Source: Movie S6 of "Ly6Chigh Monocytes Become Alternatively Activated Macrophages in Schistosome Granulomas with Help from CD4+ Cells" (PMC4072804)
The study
The authors infect Cx3cr1-gfp/+ reporter mice with the parasite, whose eggs lodge in the liver, and use intravital confocal imaging, flow cytometry and cell transfer to ask where the macrophages around eggs come from.

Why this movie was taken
It combines live imaging with antibody labelling to separate GFP+ cells by Ly6C. The liver of an anaesthetised mouse is filmed 8 weeks after infection, near an egg lodged in the sinusoids. Green: CX3CR1-GFP+ cells (monocytes, macrophages and some other cells). Red: intravenous anti-Ly6C/Ly6G (GR-1) antibody, which can also label neutrophils, plus autofluorescence of tissue and the egg. Blue: Hoechst-stained nuclei. Dark areas are vessels in the paper's similar images. Overlaid manual tracks: white for Ly6C+ GFP+ cells, yellow for Ly6C− GFP+ cells; a short green track is not explained. Single panel; z stacks every 30 s; printed clock 00:00 to 44:30 (min:s). Scale bar 50 µm.

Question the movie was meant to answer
How do GFP+ cells with and without Ly6C label behave near an egg lodged in the liver vessels?

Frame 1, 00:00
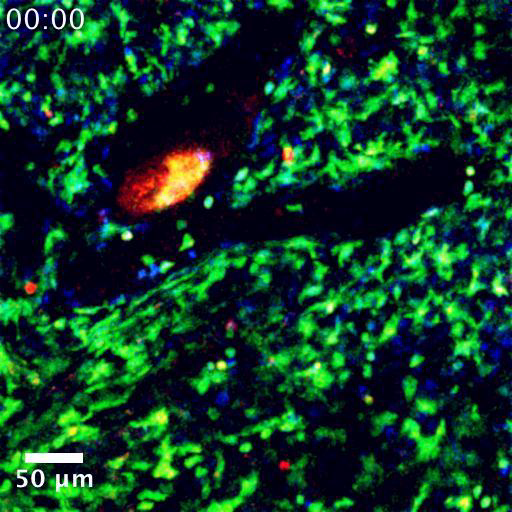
A schistosome egg is lodged in a blood vessel of a liver already heavily populated by CX3CR1-GFP+ cells after 8 weeks of infection. Adult worms in the portal and mesenteric veins release eggs, and blood flow carries some into the liver, where they are too large to pass through the sinusoids. From other work, egg antigens drive a type 2 response that walls each egg into a granuloma. Blood monocytes typically arrive as Ly6C-high cells and can lose Ly6C as they mature, so Ly6C can help separate recent arrivals from patrolling monocytes or macrophages.

Here the autofluorescent egg lies in a dark space, probably vessel lumen; the branch beside it reaches about 50 µm across, so it is probably a small vein rather than a sinusoid. No compact cuff surrounds the egg. It may have lodged recently or still be immature, since immature eggs recruit no macrophages in zebrafish larvae (PMC7815046). A few small, rounded GFP+ cells sit beside it or within the lumen, as expected of monocytes. The surrounding tissue is packed with irregular, branched GFP+ cells, probably largely macrophages, and elongated ones line up along one vessel margin. Scattered cells combine GFP with GR-1 signal, making them candidate Ly6C+ monocytes; those with GR-1 signal alone could be neutrophils or autofluorescent cells. Tracking will now test whether the Ly6C+ and Ly6C− cells crawl, arrest or drift past the egg.

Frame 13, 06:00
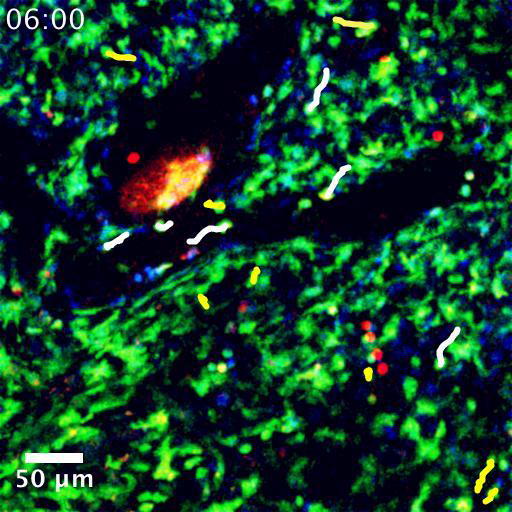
Small GFP+ cells are crawling, while the branched GFP+ network largely holds its place, as expected of settled macrophages. The clearest mover is a Ly6C+ cell in the dark space below the egg, which covers about 35–40 µm in roughly 5 minutes. That is far slower than blood flow, and another Ly6C+ cell nearby travels the opposite way, so these are probably monocytes adhering and migrating on the vessel wall rather than being swept along.

The Ly6C label does not yet separate fast from slow cells: some Ly6C− cells travel about as far, while others barely shift. Beside the egg, one Ly6C+ and one Ly6C− cell make only short excursions, perhaps held by local adhesion, but nothing converges on the egg.

Bright GR-1+ GFP− cells come and go from the first minute, mostly in different places each time and with no clear rise in number, suggesting neutrophils passing in blood. One stops near the lower vessel wall at 05:00, against a nucleus that was already there, and persists to 06:00, perhaps adherent.

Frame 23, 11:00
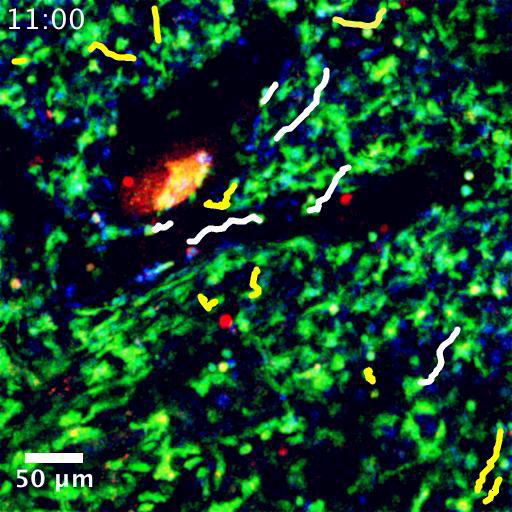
Most of the moving Ly6C+ cells keep crawling on fairly steady courses, while several Ly6C− cells turn sharply or stay local. The Ly6C+ cell below the egg advances about another 30 µm. One in the tissue above covers nearly 40 µm. Another, at the upper margin of the vessel beside the egg, creeps about 12 µm, pauses from about 08:30 to 10:30 and then moves on into the dark space opposite to the first. A fourth, newly tracked from 09:00, runs about 20 µm along the vessel edge facing the egg. These different headings and the pause again favour adhesive crawling over passive carriage. The split is loose, since some Ly6C− cells also make runs of about 30 µm.

Beside the egg, the Ly6C+ cell barely moves, but the Ly6C− cell turns and heads about 20 µm toward the vessel edge, so its hold there was temporary. No cuff is forming around the egg.

The GR-1+ GFP− cluster in the tissue has gone by 07:00. In contrast, one such cell settles below the vessel by 07:30 and stays to 11:00, probably a neutrophil arrested in a sinusoid. The GR-1 signal on the lower vessel wall dims but also stays to 11:00, consistent with lasting adhesion.

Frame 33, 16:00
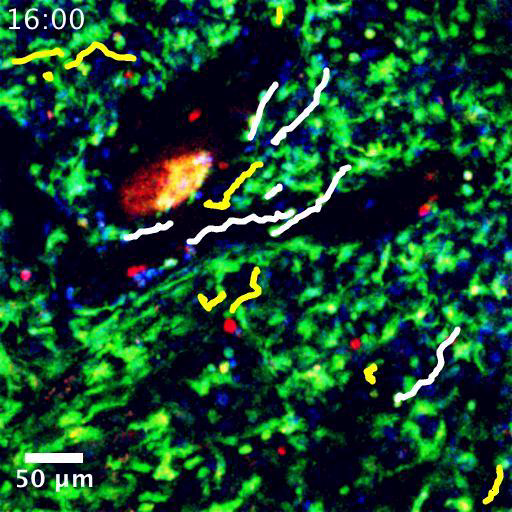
Two Ly6C+ cells crawl toward each other in the dark space below the egg, draw close at about 13:30–14:30, then pass and keep their headings, covering roughly 30 and 40 µm. Flow alone could hardly carry neighbours in opposite directions, so this strengthens the case for integrin-type adhesion and crawling on endothelium, though the molecules are not shown. GR-1+ GFP− cells crowd this space at 13:30 and 15:00 but have largely gone at 14:30, consistent with blood still passing through.

Residence beside the egg looks temporary for these round cells: its Ly6C+ cell releases and moves about 25 µm along the egg's lower side, while the Ly6C− cell continues some 25–30 µm away. In contrast, a GFP+ process without visible GR-1 signal stays on the egg's lower surface. A faint sliver in the first minutes, it has become a rod about 13 µm long by 16:00, probably an untracked GFP+ cell spreading on the egg, though a small change in imaging depth could add to it. Another Ly6C+ cell in the tissue nearly stops, and two upper Ly6C− cells travel 25–35 µm, so Ly6C still predicts motility only loosely. No cuff forms.

The arrested GR-1+ cell below the vessel stays put, and a second holds its place nearby from about 12:00, probably another sinusoidal neutrophil.

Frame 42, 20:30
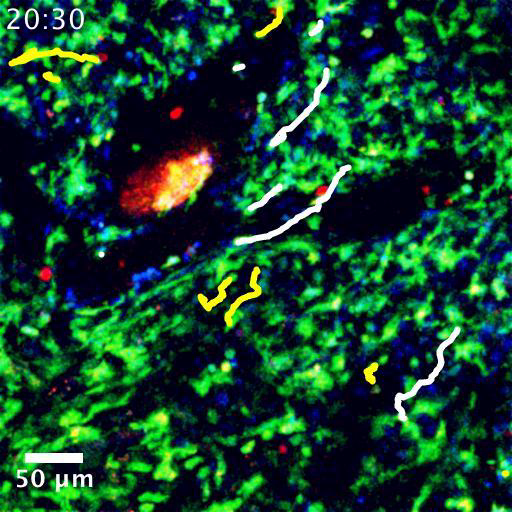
The patrol continues, and a track that ends need not mean a cell that lets go. Below the egg, one of the two Ly6C+ cells that passed each other crawls another 30 µm or so along the vessel. Its partner gains about 20 µm the other way before its track ends, but a GFP+ cell still sits at that spot at 20:30, so it probably stayed attached and was simply no longer followed. The cell on the egg's lower side adds about 15 µm before its track ends too, and a Ly6C+ track starting beside its last position may be the same cell.

Arrest and running alternate within single cells: the Ly6C+ cell in the tissue above, after its long early run, has hardly moved since about 12:00, while one at the vessel edge creeps steadily for 15–20 µm. Another in the tissue bends its course and stalls by about 19:00. Upper Ly6C− cells travel 20–30 µm, so the overlap in motility persists.

The long-arrested GR-1+ GFP− cell below the vessel shifts by 20:00 and is gone at 20:30, as is its neighbour. Probable neutrophil arrest therefore looks temporary here, lasting roughly 8–12 minutes. The weak GR-1 signal on the lower vessel wall, present since 05:00, is still there. No cuff forms around the egg, although the GFP+ process on its lower surface remains.

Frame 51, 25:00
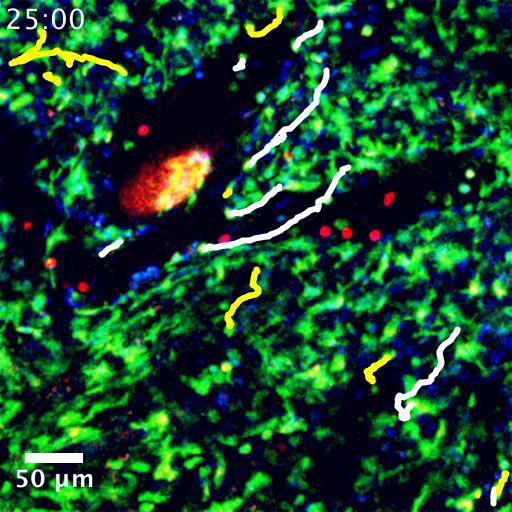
Monocyte-like cells keep patrolling the vessel beside the egg, each with its own run and stop. The long-tracked Ly6C+ cell below the egg crawls a further 30 µm or so. A Ly6C+ cell farther along the same space covers about 20 µm the opposite way, and so does the untracked GFP+ cell at the point where the passing partner was last followed, gaining about 25 µm. Endothelial crawling therefore remains a better explanation than flow. The Ly6C+ cell at the opposite margin advances nearly 20 µm but is almost stalled by 24:00. The Ly6C+ cell in the tissue above ends a stall of about 8 minutes and runs about 25 µm toward the vessel. The one deeper in the tissue waits until about 22:30 and then turns back on itself, probably because of changing adhesion or confinement.

Motility still overlaps: one upper Ly6C− cell gains 25–30 µm, while one below the vessel hardly moves.

Several GR-1+ GFP− cells touch or lie beside the egg at 23:00, but this group has dispersed by 24:00. By 25:00 three line the lower vessel wall, perhaps neutrophils rolling or newly adherent; one time point cannot show arrest. Apart from the GFP+ process on its lower surface, the egg still gathers no lasting cover.

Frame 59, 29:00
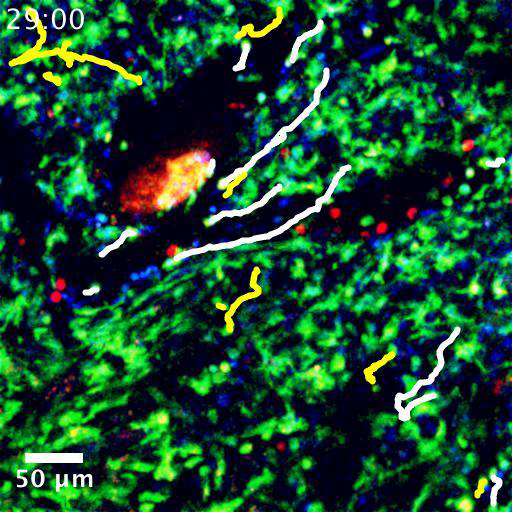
Monocyte-like cells keep crawling the vessel surfaces, and a Ly6C+ cell is now tracked along the egg itself. It appears at the egg's upper tip by 27:00 and creeps about 10 µm down the egg's side by 29:00, close to the pace of cells on the vessel wall. It may be crawling over the egg surface, although a wall lying above or below the egg could give the same view. On the egg's lower surface the GFP+ process, now about 20 µm long, stays put. No cuff forms.

At the margin facing the egg, a Ly6C+ cell advances about 30 µm while a Ly6C− cell crawls about 20 µm the opposite way on an overlapping path. This favours shared endothelial patrolling by both groups, rather than flow or an egg-derived gradient directing all cells alike. The long-tracked Ly6C+ cell adds nearly 30 µm, and the stalled one at the opposite margin resumes, covering nearly 20 µm. The tissue cell that had turned back now heads away on a new course, gaining about 20 µm, perhaps released from confinement.

The three GR-1+ GFP− cells along the lower wall did not stay put, arguing against firm arrest. Farther along the vessel, one settles at 25:30 and is joined by a second at about 27:00; the pair stays together, probably adherent neutrophils. Another holds its place within the vessel from 27:00 to 29:00.

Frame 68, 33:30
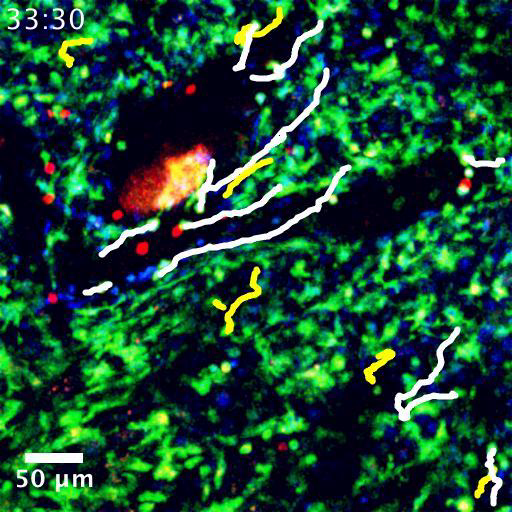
The Ly6C+ cell on the egg keeps going: it crawls about 40 µm down and past that end of the egg, mostly after 30:00. Contact with the egg again looks like part of a patrol, not capture. The Ly6C+ margin cell heading toward the egg gains only about 15 µm before its path meets this one, while its Ly6C− neighbour moves some 25 µm away. No cuff forms.

Two Ly6C+ cells at the upper vessel margin crawl toward each other and nearly meet, and two below the egg also close in on each other, each advancing 20–25 µm. Converging paths again fit adhesive crawling better than flow. Most Ly6C+ cells advance 10–40 µm, while several Ly6C− cells stay local, so the difference in motility is clearer here, though not absolute.

One GR-1+ GFP− cell of the earlier pair leaves by 30:00. The other holds through 33:30, probably an arrested neutrophil. Several more appear around the egg at 33:30, most likely in transit.

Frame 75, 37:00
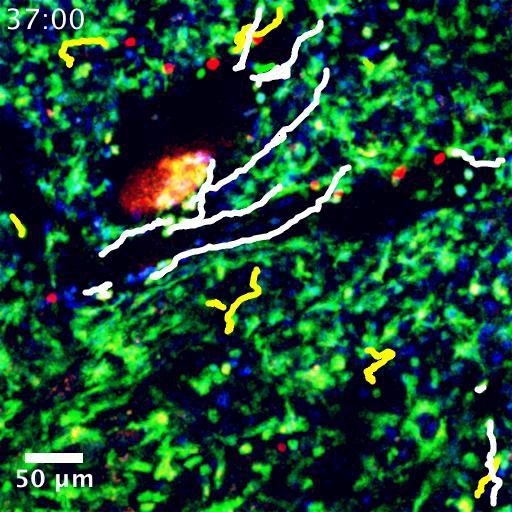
Ly6C+ cells now gather beneath the egg, the closest thing to convergence so far. Two crawling along the vessel from opposite sides meet by about 36:00, the cell that left the egg's tip reaches them along the same path, and the margin cell creeps in to the egg's side. Each advances only about 10–20 µm, and once the paths meet, three of the four edge forward by only about 5 µm in two minutes. Local adhesion, cell–cell contact or egg-derived cues could cause this, but an earlier pair met and separated, so it is not yet recruitment or a cuff.

Elsewhere the long-tracked Ly6C+ cell nearly stalls, gaining 5–10 µm, whereas another at the tissue's lower edge covers about 25 µm. A further Ly6C+ cell at the lower vessel margin, parked since about 32:00, turns back on itself at about 35:00. One Ly6C− cell doubles back about 20 µm, and a newly tracked one travels 15–20 µm, so motility still overlaps.

The GR-1+ GFP− cells around the egg have gone by 34:00, confirming transit. The probable arrested neutrophil of the earlier pair does not leave: it keeps the same place on the vessel margin at every time point, now for more than 11 minutes.

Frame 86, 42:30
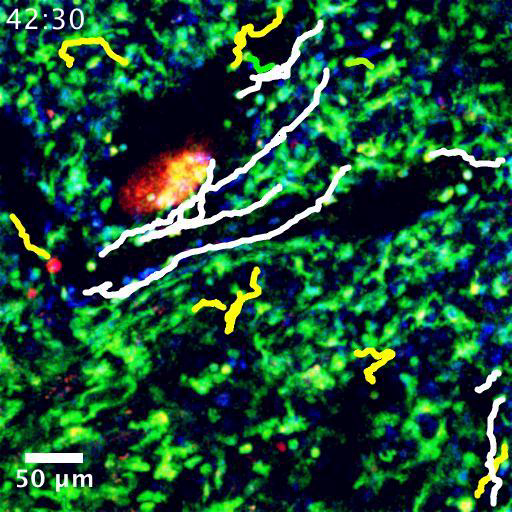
The cells beneath the egg resume crawling, so the slowdown at 37:00 looks like another temporary hold. One Ly6C+ cell moves about 25 µm along the vessel, and the margin cell creeps some 30 µm along the egg's lower side, its path overlapping those of the others. They remain close to the egg, so local adhesion or egg-derived cues could still prolong their stay, but no cuff forms.

The long-tracked Ly6C+ cell breaks its own stall while another Ly6C+ cell crawls toward it along the lower vessel margin. They meet at about 40:30 and seem to slip past each other, the long-tracked one covering 30–40 µm in all. This repeats the earlier passing of two cells, though the overlapping tracks cannot fully exclude a bounce. Several Ly6C+ cells elsewhere gain about 20 µm, but Ly6C− cells also cover 20–30 µm while others gain only 10–15 µm, so the gap between the groups narrows again.

A rounded GFP+ cell with some GR-1 signal appears in the lumen at 41:00 and holds there. GR-1+ GFP− cells at the upper vessel margin are gone by 38:00, as expected of transit. The probable adherent neutrophil at the lower margin, in place since 25:30, holds until about 41:30 and is gone from that spot by 42:30, so its arrest lasts about 16 minutes and also looks reversible.

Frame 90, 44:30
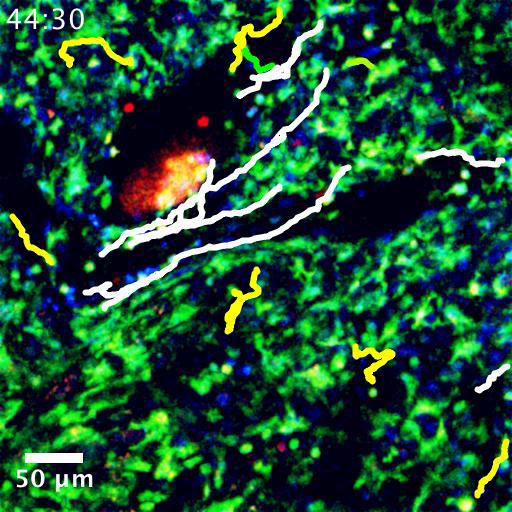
Crawling continues to the end, and meeting another cell does not hold the long-tracked Ly6C+ cell: it goes on another 10–15 µm along the vessel margin while the cell it met creeps the opposite way beside its path. Over the whole movie, from 00:30, it covers roughly 250 µm, about 6 µm/min, far slower than blood flow and slower than the roughly 9–36 µm/min reported for patrolling monocytes in other healthy vessels (PMC5742122). Such intravascular crawling is best known from Ly6C-low patrolling monocytes; here Ly6C+ cells do it too.

Beneath the egg, one Ly6C+ cell creeps about 10 µm while another hardly moves. Two elsewhere gain 5–10 µm, against about 5 µm for most Ly6C− cells, so the groups barely differ in these two minutes. The rounded GFP+ cell in the lumen has kept its place since 41:00, probably firmly adherent.

GR-1+ GFP− cells pause at the vessel margin until about 43:30, then shift and are gone by 44:30, when others appear near the egg, consistent with brief neutrophil adhesion and transit. No cuff forms in 44 minutes, which is unsurprising if granulomas take days to build, as around mature eggs in zebrafish larvae (PMC7815046).

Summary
A schistosome egg is stuck in a vessel of an inflamed liver, whose tissue is packed with mostly stationary, branched CX3CR1-GFP+ cells, probably largely macrophages. Small, monocyte-like GFP+ cells crawl past it. From 00:30 to 44:30 one Ly6C+ cell travels about 250 µm along the vessel at about 6 µm/min. Cells pass in opposite directions (13:30–14:30, and probably again near 40:30) and alternate stalls with runs, which suggests adhesion to the vessel wall, probably through integrins, rather than carriage by blood.

For the round, tracked cells, contact with the egg is mostly brief. A Ly6C+ cell appears at its tip at 27:00 and crawls down its side without stopping. Four Ly6C+ cells draw together beneath the egg by 37:00. Two have advanced again by 42:30, and cells remain there at 44:30. One contact lasts: an untracked GFP+ process on the egg's lower surface grows from a faint sliver to about 20 µm by 28:00. GR-1+ GFP− cells, probably neutrophils, come and go, with some arresting for 8–16 minutes. No compact cuff forms. That could mean recent lodging, an immature egg or a weak reaction, but could also reflect the depth imaged.

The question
Partly. Near the egg, Ly6C+ cells crawl along the vessel in long, fairly steady paths, pause and move on (16:00, 25:00, 37:00, 44:30). By the drawn tracks, nearly all Ly6C+ cells average about 3–8 µm/min. Ly6C− cells span about 1.5–7 µm/min: several stay local or turn, but one runs about 120 µm almost straight from 10:30 to 28:00. So the groups overlap strongly, and the slowest tracked cells are Ly6C−. Some Ly6C+ cells linger beneath the egg late on, but lasting recruitment is not shown.

The comparison is limited. Few cells were tracked by hand, at least one track ends while a GFP+ cell remains in place, and most Ly6C− tracks lie in tissue away from the egg, so location could explain the difference. GR-1 also binds Ly6G, and no egg-free vessel is shown here. In the study's uninfected-liver movie (Movie S2), GFP+ cells also crawl, so crawling itself needs no egg, though Ly6C was not labelled there. The movie cannot show Ly6C+ cells becoming macrophages; other work in infected mice found that most liver macrophages came from monocytes (PMC4140849).

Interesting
1. Ly6C+ cells crawl for long distances, a behaviour best known from Ly6C-low patrolling monocytes. Inflamed endothelium may support it. I am fairly confident of the crawling, less so of cell identity. Use a Ly6C-specific antibody with a Ly6G counterstain and a flow tracer, then block LFA-1 or Mac-1.

2. Several long Ly6C+ paths run the same way and overlap beneath the egg, where cells slow by 37:00. This could reflect a shared adhesive route, vessel shape or egg-derived cues. Confidence in egg attraction is low, because other cells move oppositely or leave. Egg maturity may matter: in zebrafish larvae mature eggs recruit macrophages and immature ones do not (PMC7815046). Compare headings and dwell times, and the growth of GFP+ processes on the shell, around mature and immature eggs, dead eggs, inert beads of egg size and egg-free vessels.

3. Elongated GFP+ cells stay aligned along the lower vessel margin throughout. They may be macrophages ordered by perivascular collagen, perhaps from earlier egg injury. Confidence is moderate for the alignment and low for its cause. Second-harmonic imaging of collagen with F4/80 and endothelial staining, in infected and uninfected livers, would test this.

